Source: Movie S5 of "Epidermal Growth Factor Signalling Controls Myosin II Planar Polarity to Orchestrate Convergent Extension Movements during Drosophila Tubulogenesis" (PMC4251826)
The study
The authors film the renal (Malpighian) tubules of living Drosophila embryos to study how these single-layered epithelial tubes take shape and how their cells behave, and test what epidermal growth factor (EGF) signalling does in this process.

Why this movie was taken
It is a test of lowered EGF signalling. The ctB-Gal4 driver expresses a dominant-negative EGF receptor (EGFR DN) in the tubule cells, acting only after tubule cell divisions have ceased. The same driver expresses the red fluorescent marker StingerRed, which labels tubule nuclei (shown in white). Single greyscale panel: a z-projection of confocal stacks of an anterior Malpighian tubule, anterior to the left and dorsal at the top. Stacks were taken every 45 s with a 20× objective; the printed clock runs from 0 to 360 min. Scale bar 10 µm. No control is shown in this file.

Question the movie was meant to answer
How do the shape, length and position of the tubule, and the arrangement of its nuclei, change or not over 6 hours when EGF receptor signalling is reduced in its cells?

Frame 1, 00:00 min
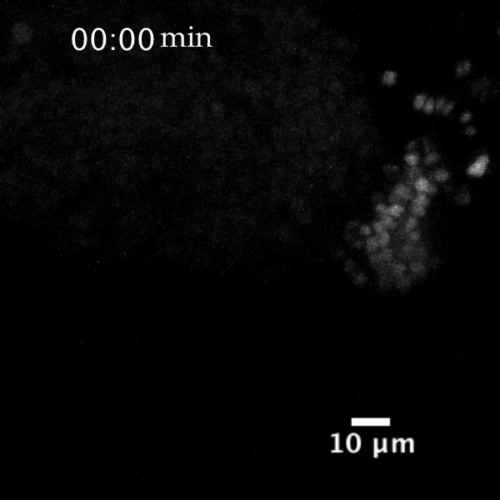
The renal tubule at the start is short and broad, consistent with a tube that has finished making cells but not yet elongated. Drosophila's Malpighian tubules are single-layered epithelial tubes that grow out from the hindgut near its junction with the midgut and later serve excretion and fluid balance. From other work, each bud first gains cells by division, under EGF (Spitz) secreted by the tip-cell lineage, and elongates only once division is complete (PMC3898071); cells then intercalate around the circumference, so that fewer cells encircle the lumen. The anterior pair also extends forward through the body cavity. EGF from the distal end could give the other cells a directional cue along the tube.

Here EGFR DN blunts reception of that signal after divisions end, so a defect would point to rearrangement or guidance rather than too few cells.

StingerRed shows nuclei packed several abreast in a mass roughly 40 µm long and 15-20 µm wide, running dorsoventrally with its broader end ventral. The large bright nucleus standing alone just posterior to the dorsal end is the tip cell, as the study's own 4-D reconstruction of this tubule marks it, so the dorsal end is distal and the broad ventral end leads toward the gut. The territory anterior to the tubule holds only faint haze, probably yolk or gut autofluorescence, and the small nuclei dorsal to it belong to other driver-expressing cells. Only nuclei are labelled, so the lumen and cell borders must be inferred.

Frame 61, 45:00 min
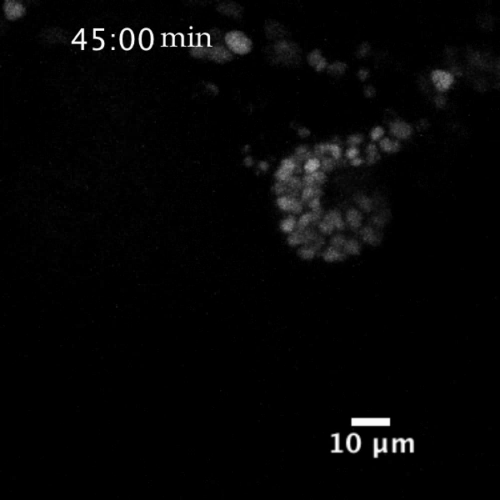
The tubule folds into a hook, so early bending still occurs with EGFR DN expressed. The straight mass begins to curve by about 10-15 min and is a clear C by 22-30 min, its bend facing anteriorly and both arms trailing posteriorly; after that the shape changes more slowly. The slender dorsal arm is distal, because the tip cell lies just beyond its free end, and the broad ventral arm is proximal.

The dorsal arm draws out to roughly two nuclei abreast, consistent with some local intercalation or stretching, whereas the bend and ventral arm stay several nuclei wide. The tip cell moves only about 9 µm forward and rises about 20 µm dorsally, well behind the bend, so the distal arm is lengthening between the two. The traced axis is now near 60-70 µm, though part of that gain is the ventral arm turning into view.

The bend sits over 20 µm further forward, but the row of small nuclei dorsal to it shifted at least as far. Movement of surrounding tissue could therefore account for much of this advance, and it is not yet evidence of active tubule migration. In other work the bend, or kink, is the part that leads forward movement and responds to Dpp guidance cues (PMC3898071).

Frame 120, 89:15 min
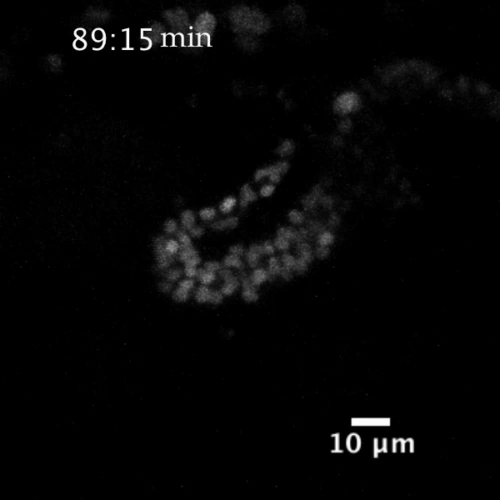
The renal tubule is lengthening and moving forward even with EGFR DN expressed, so reduced EGF reception has not abolished either process. The tight C opens into a long U, and its axis grows to about 90-100 µm. Some of that gain is probably the dim proximal arm uncurling into view.

The distal arm is now only one or two nuclei abreast, whereas the proximal arm keeps three or four. This uneven thinning fits local intercalation near the tip, although pulling on the distal arm as the bend advances could also stretch it.

The bend moves only a few µm until about 60 min, then advances steadily, ending about 30 µm further forward and also more ventral. The tip cell follows it, about 25 µm forward, and stays some 18 µm from the nearest nucleus of the distal arm. The dorsal nuclei outside the tubule move much less, so tissue drift explains little of this advance. Guided migration of the bend, elongation pushing it forward, or both are likelier. In the study's control movie the bend gains a similar distance over these minutes, so the forward drive looks largely intact here.

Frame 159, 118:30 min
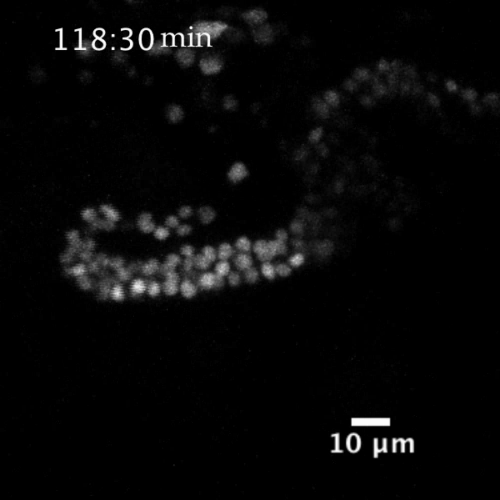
The tubule keeps elongating and advancing despite EGFR DN. The bend moves forward about 24 µm at a fairly steady pace, while the proximal arm straightens along the body axis and lengthens to roughly 60-70 µm. Its StingerRed nuclei now lie about three abreast in more orderly rows, where they were three or four, so probably some circumferential intercalation continues, although stretch or a shift in viewing angle could contribute.

The proximal arm stays anchored at its gut end, where it runs into dim nuclei. The nuclear arc posterior and dorsal to it, probably part of a posterior tubule, hardly moves, so drift of the whole embryo does not explain the advance.

The distal arm does not lengthen: its free end travels about 26 µm forward and ventrally with the bend. The tip cell goes about 29 µm forward and closes its gap with the arm from about 18 to 14 µm. In the study's control the bend has advanced about as far by this time, but it draws well ahead of the distal end, leaving a longer distal arm. The first difference under EGFR DN is thus probably in distal elongation, not in forward movement.

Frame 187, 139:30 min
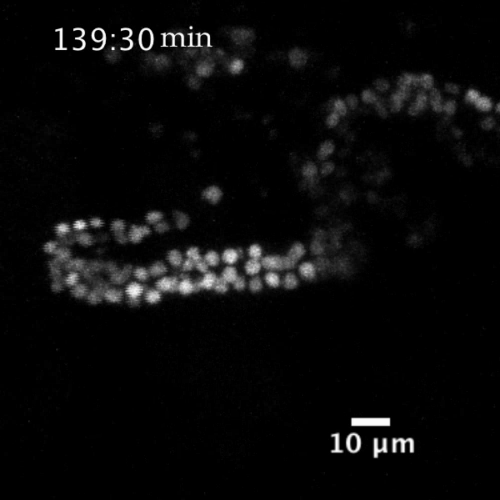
The renal tubule is still extending, but its advance has slowed: the bend gains only about 5 µm in 21 min, against about 24 µm in the previous 29. The proximal arm lengthens by about 7 µm, because its gut-ward end also shifts a little posteriorly, as does the nuclear arc. The two ends separate, so this is lengthening rather than whole-embryo drift.

In the study's control movie the bend still covers nearly 30 µm over the same minutes. The slowing is therefore probably an effect of lowered EGF reception, with the reservation that this compares one embryo with one.

The arm does not narrow measurably. StingerRed nuclei remain two to three abreast, so intercalation is slow or masked in this projection, and stretch by the posterior shift could contribute.

The distal arm's free end moves about 7 µm forward, slightly faster than the bend, so this arm shortens. The gap in its nuclear chain closes, suggesting compaction or nuclei turning into view. The tip cell advances by the same amount while descending toward the arm, now about 11 µm from it.

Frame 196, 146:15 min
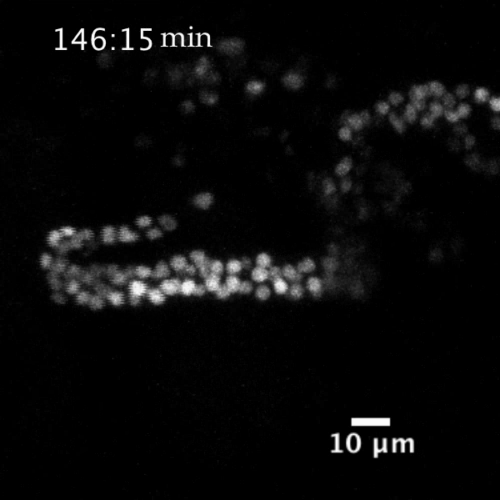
The renal tubule lengthens only slightly with EGFR DN expressed. Its bend advances about 1-2 µm, and the proximal end of the ventral arm shifts about 2 µm posteriorly. StingerRed nuclei in this arm move further back the nearer they lie to the gut end, as expected if the arm is being stretched along its length. The neighbouring nuclear arc moves about 4 µm posteriorly, so gut or body movement may supply some of the pull. The arm stays two to three nuclei wide, and no nucleus clearly changes neighbours, so intercalation is not resolved here.

The distal arm's nuclei move 2-3.5 µm forward, faster than the bend, so the arm shortens slightly. Its cells are probably being drawn toward the bend, or packing closer. The tip cell also goes forward, staying about 11 µm from the free end, so it travels with the arm instead of holding it back. More dorsal nuclei sink 5-6 µm as surrounding tissue shifts ventrally.

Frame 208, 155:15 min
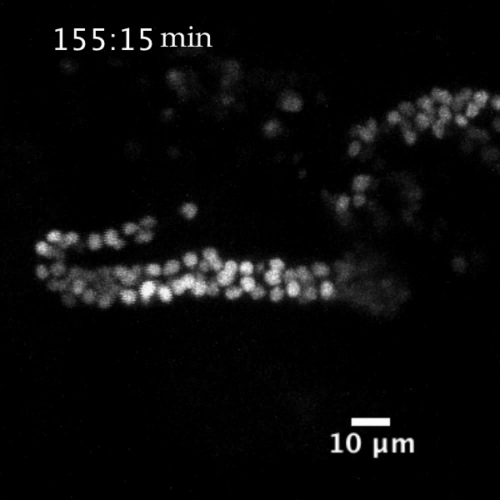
The renal tubule is now mostly being drawn around its own bend, with little stretching. StingerRed nuclei in the distal arm advance about 3 µm, those at the front turn ventrally, and those in the proximal arm retreat 2-3 µm, while the bend itself gains only about 1 µm. The bend is therefore a position that cells pass through. Spacing along the proximal arm hardly changes, so some of the lengthening I credited to this arm may be cells arriving from the distal one.

The gut-ward nuclei retreat from the start, and those nearer the bend follow mainly after about 149 min, as expected if the pull comes from the proximal end. The neighbouring arc also moves posteriorly and ventrally, so gut movement probably contributes. The tip cell keeps its spacing of about 11 µm from the free end and comes forward with it. In other work, tip cells anchor to muscles and hold the bend's cells in place; where tip cells are ablated, bend cells move faster into the proximal arm and the distal arm shrinks (PMC3898071). Sliding here might likewise reflect weak anchorage.

The proximal arm stays two to three nuclei wide, with no clear neighbour exchange, so intercalation is at best slow here. The study's control bend advances nearly 10 µm in the same minutes while both arms lengthen, so this exchange of length between arms is probably a result of lowered EGF reception.

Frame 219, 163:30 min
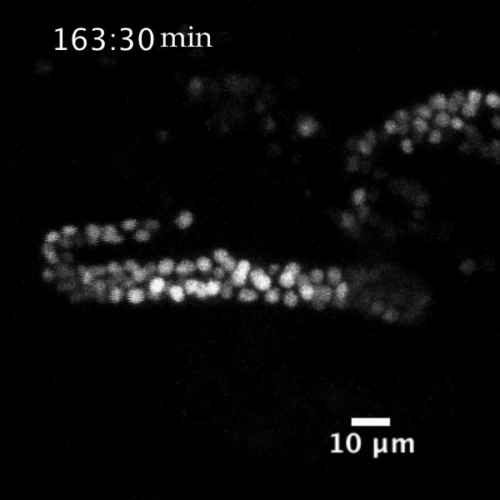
The renal tubule is now being pulled toward the gut as a whole: for the first time the bend itself retreats, by about 2 µm posteriorly and mostly after 159 min. In the study's control movie the bend is still gaining roughly 1 µm per minute at this stage, so the halt is probably an effect of EGFR DN.

StingerRed nuclei near the gut move back nearly 4 µm, against about 2.6 µm for those closer to the bend, and the dim gut-ward tissue shifts about 5 µm. This gradient again points to a proximal pull with slight stretch. The nuclear arc moves mainly ventrally instead, so the two tissues are not simply drifting together.

The distal arm's nuclei barely move along the axis, while the tip cell sinks and closes its gap with the free end from about 11 to 8-9 µm, so whatever joins them is not of fixed length.

In mid-arm, one pair of nuclei tilts from crosswise to oblique. That could be early intercalation, but rolling of the tube or overlap in projection would look the same, and the arm narrows very little.

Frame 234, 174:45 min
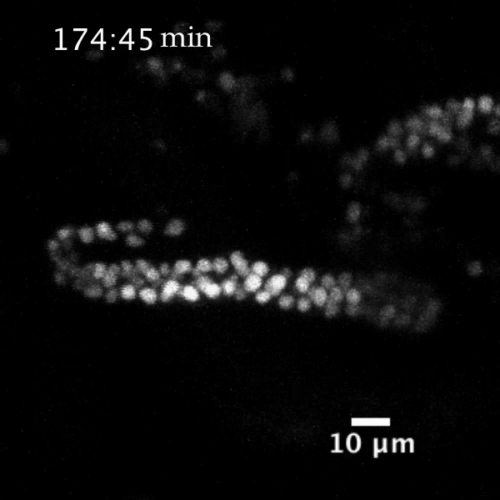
The renal tubule has gone back to sliding around its bend. StingerRed nuclei in the proximal arm move about 3-4 µm toward the gut at a steady pace, while the distal arm's nuclei go 1-2 µm forward, mainly after 167 min. The bend retreats only about 1 µm as cells turn through it, so the whole-tubule retreat I described was brief.

The stretch gradient has also gone: mid-arm nuclei now move about 4 µm, against 3 µm near the gut. Proximal pull alone no longer explains this. The nuclear arc shifts forward and ventrally, opposite to the proximal arm along the body axis, so a turning movement of surrounding tissue might be helping to drive both arms.

The tip cell moves forward with the free end of the distal arm, keeping a gap of about 8 µm, so it is not holding that end in place.

In mid-arm, two overlapping nuclei separate across the tube. Intercalation would narrow the arm, so rolling is likelier; it stays two to three nuclei wide under EGFR DN.

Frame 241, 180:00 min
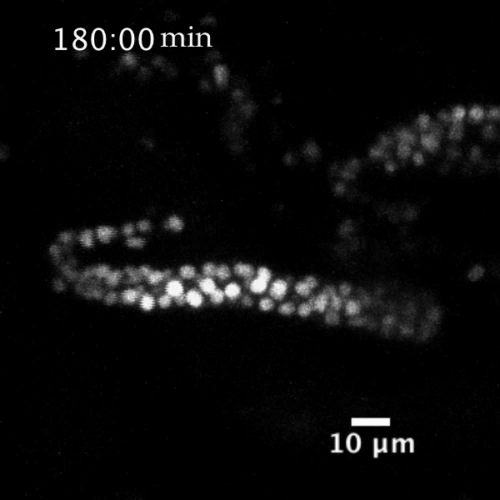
The renal tubule has almost stopped sliding around its bend. Distal-arm nuclei hold their axial position, mid-arm nuclei of the proximal arm move only 1-1.5 µm toward the gut, and those nearest the gut hardly move along the axis. The proximal pull has therefore faded. The arm instead sinks 1-2.5 µm ventrally, most near its gut end, as if displaced by surrounding tissue.

The nuclear arc moves about 2.5 µm forward and as far ventrally, yet the distal arm does not advance with it. This weakens my idea that turning tissue drives both arms. The tip cell keeps its gap with the free end and pauses with it.

At the dorsal edge of mid-arm, a steeply tilted pair of nuclei swings to lie along the tube within about 3 min and stays there. That is the direction intercalation would produce, but rolling is equally possible without cell borders. With EGFR DN expressed, the arm remains two to three nuclei wide and gains no clear length, although the study's control tubule is still lengthening at this age.

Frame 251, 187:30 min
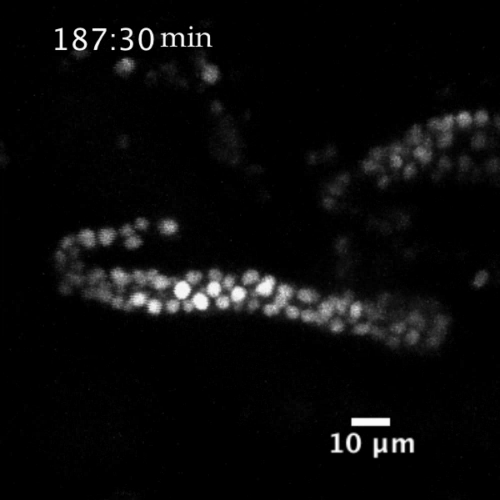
The renal tubule resumes sliding toward the gut after its near-halt, with little true lengthening. StingerRed nuclei in the front and middle of the proximal arm move about 1.5-2 µm posteriorly, and the bend retreats about 1.5 µm. The distal arm mostly holds its place, its free end edging under 1 µm forward, so it shortens as the bend takes up its front nuclei.

The dim gut-ward end moves 2-2.5 µm back and sinks almost 3 µm, consistent with renewed proximal pull, although intermediate nuclei shift only about 1 µm along the axis, so the pull is not transmitted as a simple stretch. The nuclear arc moves 2-3 µm forward and ventrally, so surrounding movement remains a possible contributor.

The tip cell advances about 1.5 µm, narrowing its gap with the free end to about 7-8 µm, so its connection with the arm is flexible.

At mid-arm's dorsal edge, a pair lying along the tube turns oblique, opposite to what intercalation would produce, which favours rolling. With EGFR DN, the arm stays two to three nuclei wide.

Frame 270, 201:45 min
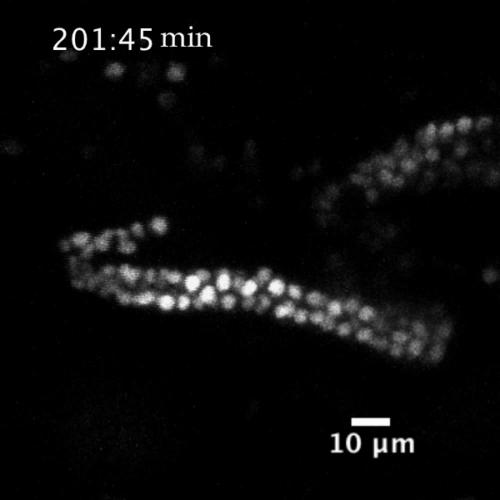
The renal tubule keeps sliding through its bend, and the hairpin tightens. StingerRed nuclei in the front and middle of the proximal arm move about 3 µm toward the gut, while distal-arm nuclei go 1-1.6 µm forward and the ventral side of the bend retreats about 3 µm. The arms close by nearly 2 µm. The leading edge now lies about 7 µm behind its position at 157 min, whereas in the study's control it has moved over 30 µm further forward in the same time.

The gut-ward end moves under 1 µm back but sinks almost 3 µm, so the arm tilts and packs slightly along its axis instead of stretching. This weakens the proximal-pull idea again. The nuclear arc moves about 3.5 µm forward and ventrally, so surrounding tissue may help bring about the sliding and tilt.

In mid-arm, the bright central nuclei gradually shift about 1.7 µm dorsally while both edge rows stay nearly level, which favours rolling over intercalation. With EGFR DN, the arm stays two to three nuclei wide.

The tip cell closes its gap with the free end to about 5.5 µm by 195 min, then keeps pace, so the distal region is becoming more compact.

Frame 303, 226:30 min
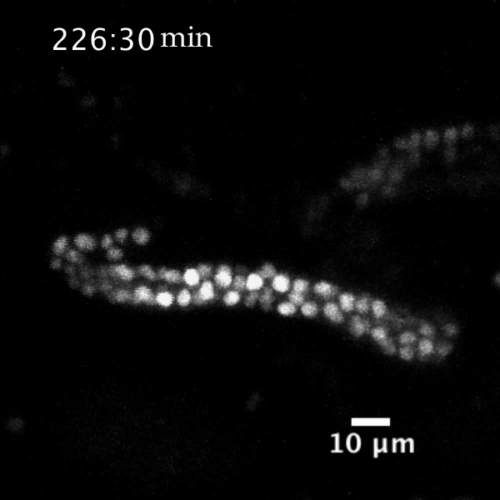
The renal tubule's proximal arm lengthens again under EGFR DN instead of only sliding around its bend, but the distal arm shortens meanwhile, so the whole axis gains little. StingerRed nuclei in the front third of the proximal arm hold their axial position, mid-arm nuclei move about 1.3 µm toward the gut, and those further back about 3 µm, so the middle-to-rear segment stretches by roughly 3 µm. The gut end moves only about 2 µm, so simple proximal pull explains this poorly; local extension in that segment fits better.

There, two overlapping nuclei separate after about 222 min, one settling between the edge rows. Local intercalation could do this, but so could rolling, and the arm remains two to three nuclei wide.

The distal arm slides 4-5 µm forward, its free end fastest at about 205-214 min. Its front nuclei now form the leading edge, which gains about 2 µm, so the advance I called stopped has resumed modestly. The study's reconstruction likewise follows rings of cells from the distal arm to the front of the bend, confirming that bend cells are being replaced. The tip cell advances with this arm, still about 5 µm behind it. The nuclear arc also shifts forward and ventrally, so tissue movement may still contribute.

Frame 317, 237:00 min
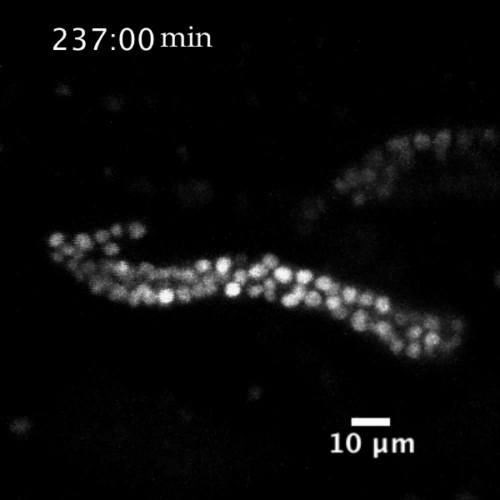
The renal tubule keeps lengthening slowly under EGFR DN, with both ends contributing. The leading edge gains about 1 µm and the gut-ward nuclei retreat nearly 2 µm, while nuclei in the front of the proximal arm hold their axial position and mid-arm nuclei move back 1 µm or less. This supports extension along the arm, though the graded retreat also fits renewed proximal pull.

The middle of the arm steadily bows dorsally by 2-2.7 µm. A faint spot ventral to it rises by a similar amount, so surrounding tissue probably pushes the arm up, rather than the arm buckling under its own growth. The nuclear arc instead moves forward and slightly ventrally, ruling out uniform drift.

StingerRed nuclei stay two to three abreast without clear neighbour exchange, so intercalation remains unresolved; several mid-arm nuclei dim, but this comes and goes. The tip cell moves forward and dorsally with the distal arm, about 5 µm behind it.

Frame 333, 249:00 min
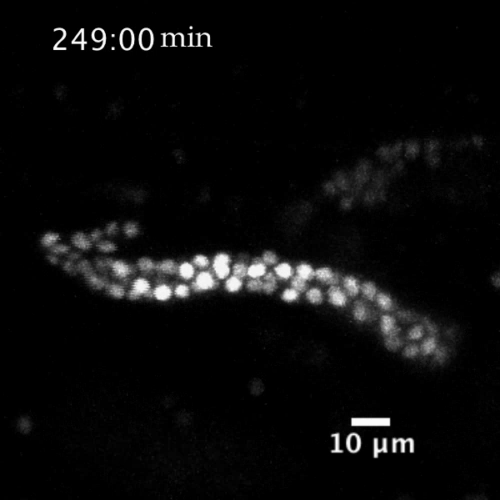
The renal tubule still extends modestly under EGFR DN, now only from its front. Leading-edge StingerRed nuclei gain about 1.5 µm, mostly late and unevenly, and front nuclei of the proximal arm shift about 1 µm forward after roughly 243 min. Mid-arm nuclei hold their axial position, so the front segment lengthens by about 1 µm. The gut-ward end no longer retreats, so fresh proximal pull cannot explain this gain. Local extension or traction near the bend fits better.

The rear half of the arm rises about 2 µm while its gut end stays put, so the bow spreads posteriorly. A faint ventral spot rises too, by a little over 1 µm, again suggesting a push from surrounding tissue, while the nuclear arc moves about 3 µm forward and up to 2 µm ventrally.

Mid-arm nuclei brighten, fade and brighten again, probably as focal depth varies. Their neighbours stay recognisably the same, with no lasting exchange or narrowing, so intercalation is still not resolved. The tip cell keeps its roughly 5 µm gap with the distal arm.

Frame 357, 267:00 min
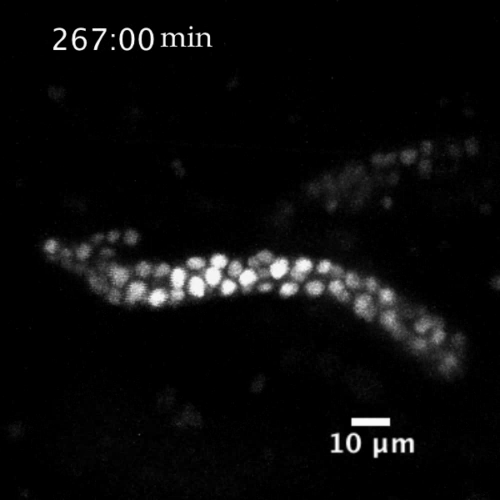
The renal tubule is now stretching along its middle and rear, without advancing, under EGFR DN. StingerRed nuclei in the front half of the proximal arm move about 1-2 µm toward the bend, mostly after 258 min. Those further back hold their axial position, and gut-ward nuclei retreat about 2 µm. The leading edge gains nothing, so cells pack closer behind the bend, which argues against traction at the bend driving this lengthening. Local extension plus renewed proximal pull fits better.

Bright central nuclei shift ventrally more than either edge row, and an overlapping pair separates obliquely. Rolling, now opposite to the earlier direction, explains this better than intercalation, because the arm does not narrow.

The front sinks 1-2.5 µm while the middle-to-rear part rises about 2 µm. The faint ventral spot barely rises, weakening my idea that tissue pushes the arm up. The front of the nuclear arc advances about 4 µm, so tissue movement persists. The tip cell sinks with the distal arm, still about 5 µm away.

These gains are small: the visible axis is near 140 µm, hardly more than at 180 min. The study's control tubule measures over 350 µm by now, much of it a distal arm thinning to a single row of nuclei, so lowered EGF reception has probably curtailed elongation.

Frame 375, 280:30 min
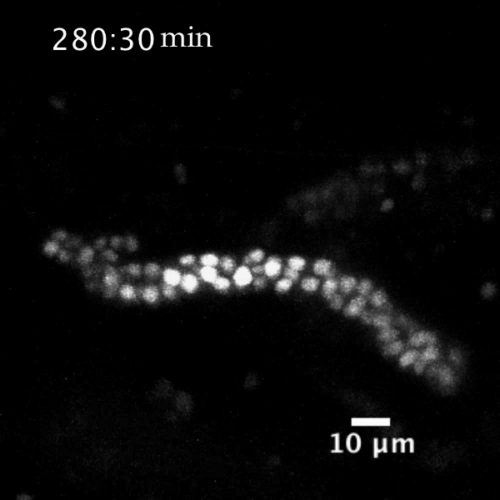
The renal tubule's proximal arm is carried toward the bend with no further advance at the front. From about 272 min, most front and middle StingerRed nuclei move 1-2.5 µm forward, yet the leading edge stays put, so cells pack closer behind the bend or begin turning through it. A nucleus newly visible dorsally at the front fits such turning. Several unrelated nuclei posterior and ventral to the tubule also shift about 1.7 µm forward, so tissue movement may do much of the carrying.

The gut-ward end sinks roughly 3.5 µm without retreating, steepening the rear segment and drawing it out by about 3 µm. This does not support continued posterior pull. More nuclei appear there, three or four abreast, so the segment is probably rolling or tilting into view; intercalation should narrow it.

Mid-arm neighbours stay recognisable and two to three abreast, with no clear intercalation under EGFR DN. The distal arm and tip cell sink together by about 1.5 µm, keeping a gap of 4-5 µm.

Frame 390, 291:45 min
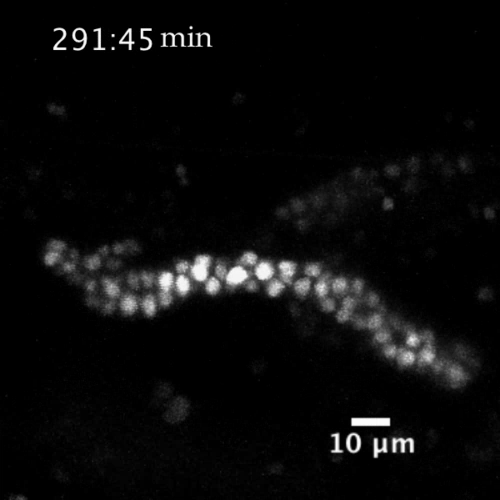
The renal tubule stretches at its gut end while the rest of the proximal arm keeps sliding toward the bend, under EGFR DN. StingerRed nuclei from the middle to the rear move steadily about 1.5-2.4 µm forward, those approaching the gut under 1 µm, and the gut-ward end retreats about 2.5 µm. The gut-ward segment therefore lengthens by about 3 µm and thins from three or four nuclei abreast to two or three. Renewed proximal pull or local intercalation could do this, but so could the end turning in the projection.

The leading edge reaches about 2 µm forward by 287 min but falls back by 292 min, so the bend cannot hold the gain, and cells pack about 2 µm closer behind it. Several posterior nuclei now hold still, so tissue drift explains the forward carrying less well than I suggested. Front, bend and distal arm sink 1-3 µm, mostly after about 289 min, as the leading edge recoils.

In mid-arm, a stacked pair overlaps more without lasting neighbour exchange, which favours rolling. The tip cell sinks slightly but stays about 4 µm from the distal arm.

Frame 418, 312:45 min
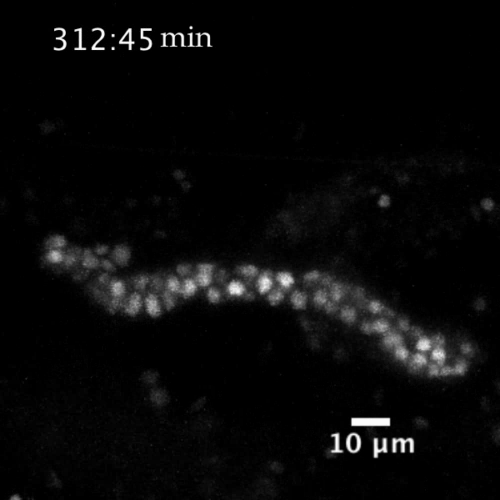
The renal tubule slides around its bend again under EGFR DN, reversing the earlier forward carrying. The tip cell and the free end of the distal arm advance about 3 µm, while nuclei at the front of the proximal arm move 1-2 µm back, mostly after 309 min. The leading edge makes no net gain, so cells are turning through it.

Mid-arm nuclei hold their axial position or edge forward, whereas those approaching the gut retreat about 3 µm. The rear half therefore stretches by about 3 µm and the front half packs closer. The gut-ward end shifts only about 1 µm back and rises about 2 µm; cells crowd or turn into view there, which fits local extension better than proximal pull.

Mid-arm sinks steadily by about 3 µm, both edge rows included, flattening the bow. Dim tissue ventral to it also sinks, so shared tissue movement is likely. Neighbours stay recognisable and two to three abreast, leaving intercalation unresolved. The tip cell keeps a gap of 4-5 µm from the rest of the arm. The nuclear arc fades, probably leaving the imaged depth, so it no longer serves as a reference.

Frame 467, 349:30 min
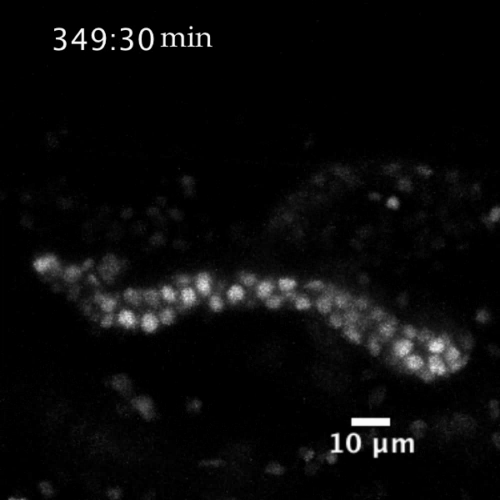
The renal tubule lengthens again under EGFR DN, and its leading edge, with no net gain since about 249 min, moves roughly 2.5 µm forward, starting at about 330 min. StingerRed nuclei at the front of the proximal arm move 1-3 µm forward, those in the middle hold still, and those near the gut retreat about 3 µm. The arm thus stretches by several µm, shared between both halves. Its visible gut end stays put, so cells there pack closer or turn out of view.

The mid-arm nuclei keep their neighbours, and the two front rows come no closer together. Intercalation therefore remains unresolved, and distributed stretch is at least as likely; the rear is still about three abreast.

The front sinks 3-4 µm and mid-arm under 2 µm. Unrelated ventral nuclei move forward and ventrally too, so tissue movement probably contributes. At the leading edge, two stacked nuclei merge into one elongated profile, probably overlapping as the bend turns. The tip cell moves with the distal arm, 5-6 µm away. The nuclear arc partly reappears, supporting a focal-depth cause for its fading.

